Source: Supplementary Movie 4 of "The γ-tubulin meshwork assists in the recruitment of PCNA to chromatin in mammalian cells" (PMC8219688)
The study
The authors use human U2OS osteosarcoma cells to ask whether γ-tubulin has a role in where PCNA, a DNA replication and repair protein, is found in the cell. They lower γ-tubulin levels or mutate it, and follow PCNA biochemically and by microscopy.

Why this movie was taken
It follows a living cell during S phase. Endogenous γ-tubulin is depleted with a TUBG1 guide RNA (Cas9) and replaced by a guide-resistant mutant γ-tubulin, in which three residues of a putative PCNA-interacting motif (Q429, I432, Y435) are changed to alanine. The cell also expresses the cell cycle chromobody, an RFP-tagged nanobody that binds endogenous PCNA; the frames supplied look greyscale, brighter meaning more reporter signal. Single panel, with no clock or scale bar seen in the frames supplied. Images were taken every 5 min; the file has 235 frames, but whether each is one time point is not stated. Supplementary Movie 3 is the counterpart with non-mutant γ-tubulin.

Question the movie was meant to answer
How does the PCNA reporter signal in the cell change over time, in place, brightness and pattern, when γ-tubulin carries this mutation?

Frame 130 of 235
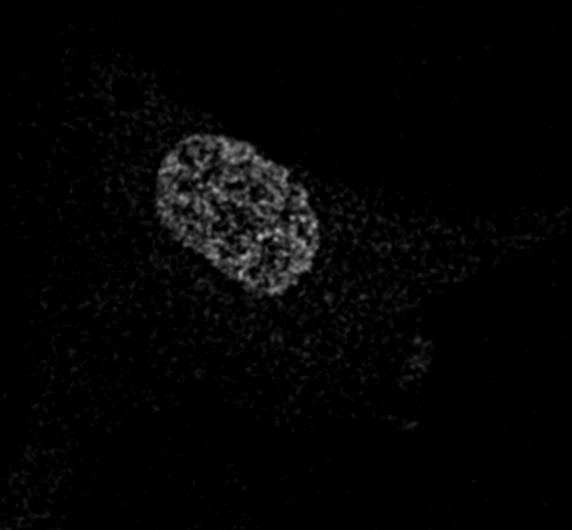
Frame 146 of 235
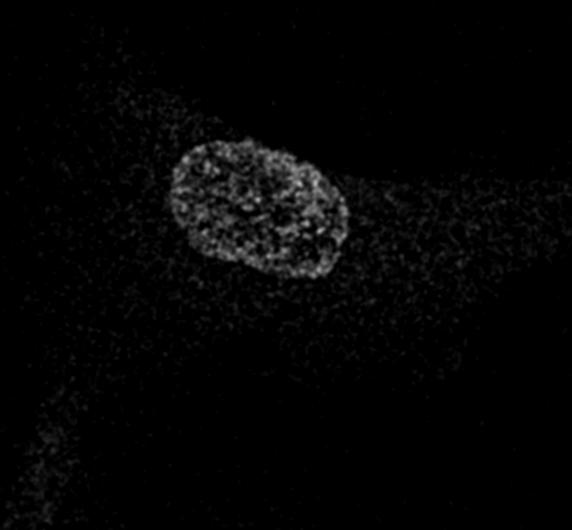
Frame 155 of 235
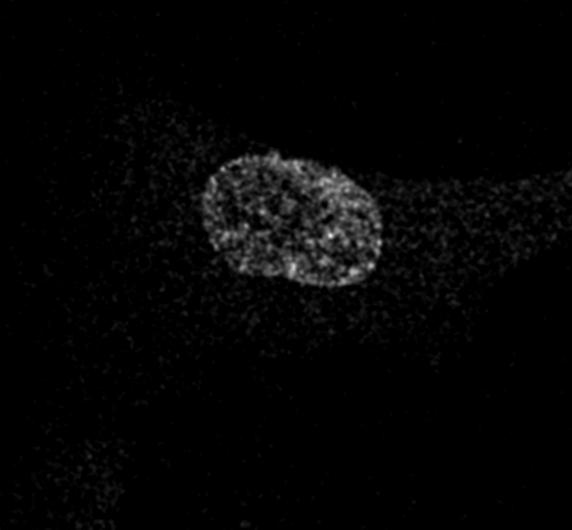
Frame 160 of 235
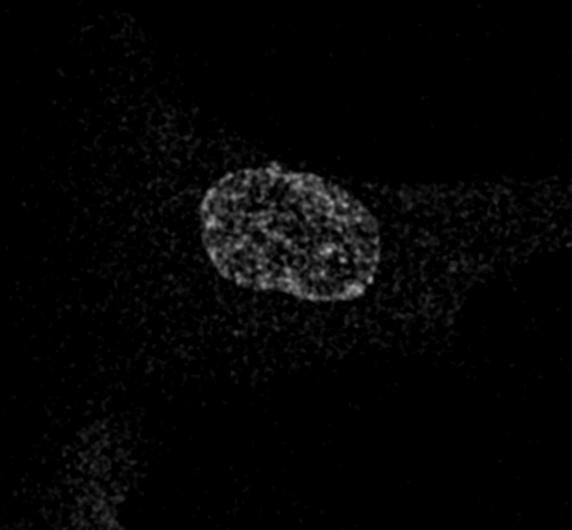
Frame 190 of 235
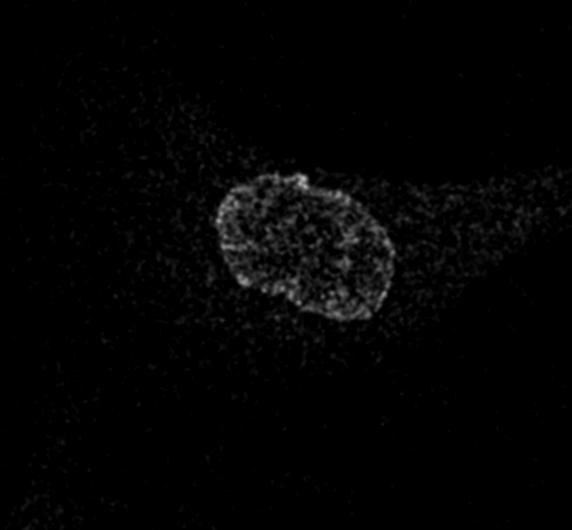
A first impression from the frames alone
PCNA signal drains from the nucleus without first consolidating into large late foci. Seen: the dense mesh fades in the interior while the rim holds for a time, then the rim also weakens. The nucleus ends dim and granular. At no sampled time does PCNA condense into fewer, larger, brighter foci. Established: S phase normally moves from many small foci to fewer, larger heterochromatic ones. Inference: a merely slowed S phase should keep a high loaded signal and run the same patterns later. Falling signal with the last pattern skipped fits better with clamps being lost or not retained, origins failing to fire late, or an aborted S phase. The notes settle on 'slowed or incomplete', but these outcomes differ. Bleaching, focus and a single cell are the main limits.

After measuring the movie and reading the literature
Mutant cell dims without large late PCNA foci
In the one filmed cell with mutant gamma-tubulin, the replication marker in the nucleus roughly halves in brightness without forming the large late clusters that three of three non-mutant cells form, but the film ends before replication is seen to finish, so it cannot show whether that stage is skipped, late or lost.

Untested first: no EdU, DNA content, z-stack, mitosis or bleaching control exists for this cell, so the film cannot say why the reporter dims or how S phase ends.

Seen. In 1 of 1 mutant movie cell, nuclear PCNA reporter falls from 52 to 28 grey levels between frames 130 and 235. The interior fades first, the rim stands out (rim/core up to 1.9 at frame 190) and then weakens. Grain size stays at 3.6-4.2 px, whereas in the control of Movie 3 it rises above 5 px as clusters form. Large late foci form and resolve in 3 of 3 non-mutant cells followed. The observation is therefore mostly right. However, the mutant cell in the paper's Fig. 7b does form discrete bright foci, so their absence is not a rule for the mutant.

"Draining" is only partly supported. Nucleus/cytoplasm falls to 0.64-0.73 from frames 130-160 and to 0.68-0.90 from frames 100-130, while cytoplasm dims too. My first measure, with one ring and an earlier baseline, had suggested no loss; the wider test went against it. Relative pattern contrast does not collapse as it does at the control's S exit, but in absolute terms interior pattern about halves while the rim is nearly kept. The control's ratio falls at least as much during a normal S exit, so a falling ratio does not identify clamp loss.

Best reading, about 45%: a slow, weak S phase cut off by the end of the file. Non-mutant cells also show a rim first and large foci some 40 frames or more later, about all the time left after this cell's rim peak. Against it, the rim has faded by frame 235 with nothing following. Clamp loss, optical or reporter causes, and late-origin failure remain open. A Movie 3 neighbour brightens threefold, which speaks against strong bleaching there, but settings for Movie 4 are unknown.

Source and literature. The paper already reports smaller, dimmer foci, no nucleolar rise and slower S; its populations are delayed but reach G2/M. Its intensity plot ends at 675 min, near frame 140 if clocks agree. Nearest independent paper opened: PMC3447815, where low-dose hydroxyurea removes mid and late chromobody patterns but cells complete S. That shows a skipped pattern need not mean aborted replication. What is left as new is one cell's rim outlasting its interior, too little to claim a mechanism.

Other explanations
1. Real loss or poor retention of clamps, or abortive S (20%; the first reader's preference). For: nucleus/cytoplasm falls; less chromatin PCNA on blots; colonies reduced. Against: rim pattern kept in absolute terms to ~230; the population reaches G2/M; the control's ratio falls as much or more during normal S exit (to 0.40-0.45 from 100-130), so a falling ratio does not distinguish loss from completion.
2. Optical or reporter cause: bleaching, turnover or plane shift (20%). For: cytoplasm also dims; image appears single-plane. Against: a neighbour in Movie 3 with no foci brightened from 17 to about 50 over frames 1-109, so bleaching is not dominant there, though Movie 4 settings may differ; the rim looks sharp at 186-212.
3. Replication-stress-like failure of late origin firing (15%). For: low-dose hydroxyurea removes mid and late chromobody patterns while cells still finish S (PMC3447815); more asymmetric forks in the mutant after aphidicolin. Against: hydroxyurea cells show no peripheral stage at any specific time, this cell does; inter-origin distance is shorter in the mutant, i.e. more, not fewer, origins fired under that assay.

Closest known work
PMC8219688 (source, opened): nearest for this mutant. Same: smaller, dimmer CCC foci, no nucleolar build-up, slow S. Differs: does not describe the late dimming or the rim outlasting the interior.
PMC3447815 (opened): nearest independent result. PCNA chromobody in HeLa; low-dose hydroxyurea removes mid- and late-S patterns, keeps foci small and at least doubles S phase (16-20 h v ~8 h), yet cells complete S (15 cells, z-stacks). Same: reporter type, 5-min imaging, missing late pattern in a long S phase. Differs: drug, no peripheral stage. It shows that a missing late pattern need not mean aborted S.
PMC11765805 (passages read): acute hydroxyurea removes PCNA from foci within minutes; far faster than the dimming here.
PMC13582872 (not opened): gamma-tubulin meshwork and centromeres.
What is left as new: only a one-cell description that the rim outlasts the fading interior.

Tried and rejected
My earlier statement that there was no lasting nuclear loss: withdrawn after wider tests. Relative persistent contrast as proof of no unloading: withdrawn, since it cannot see proportional loss. Frame-to-frame correlation as a bound/diffuse test: rejected, because the control's diffuse G2 nucleus still scores 0.68-0.75 in the interior from nucleolar holes. Clump size at a relative threshold and raw coefficient of variation: weak when the image is dim. The control's fall from ~112 to 50.5 as evidence of non-specific dimming: narrowed, because the later part is normal S exit. Reversed movie: rejected, the nucleus grows as in the control. Masks before about frame 14 are unreliable. The Movie 3 neighbour was tracked automatically with variable mask size. Scripts at checks crashed and gave no results.

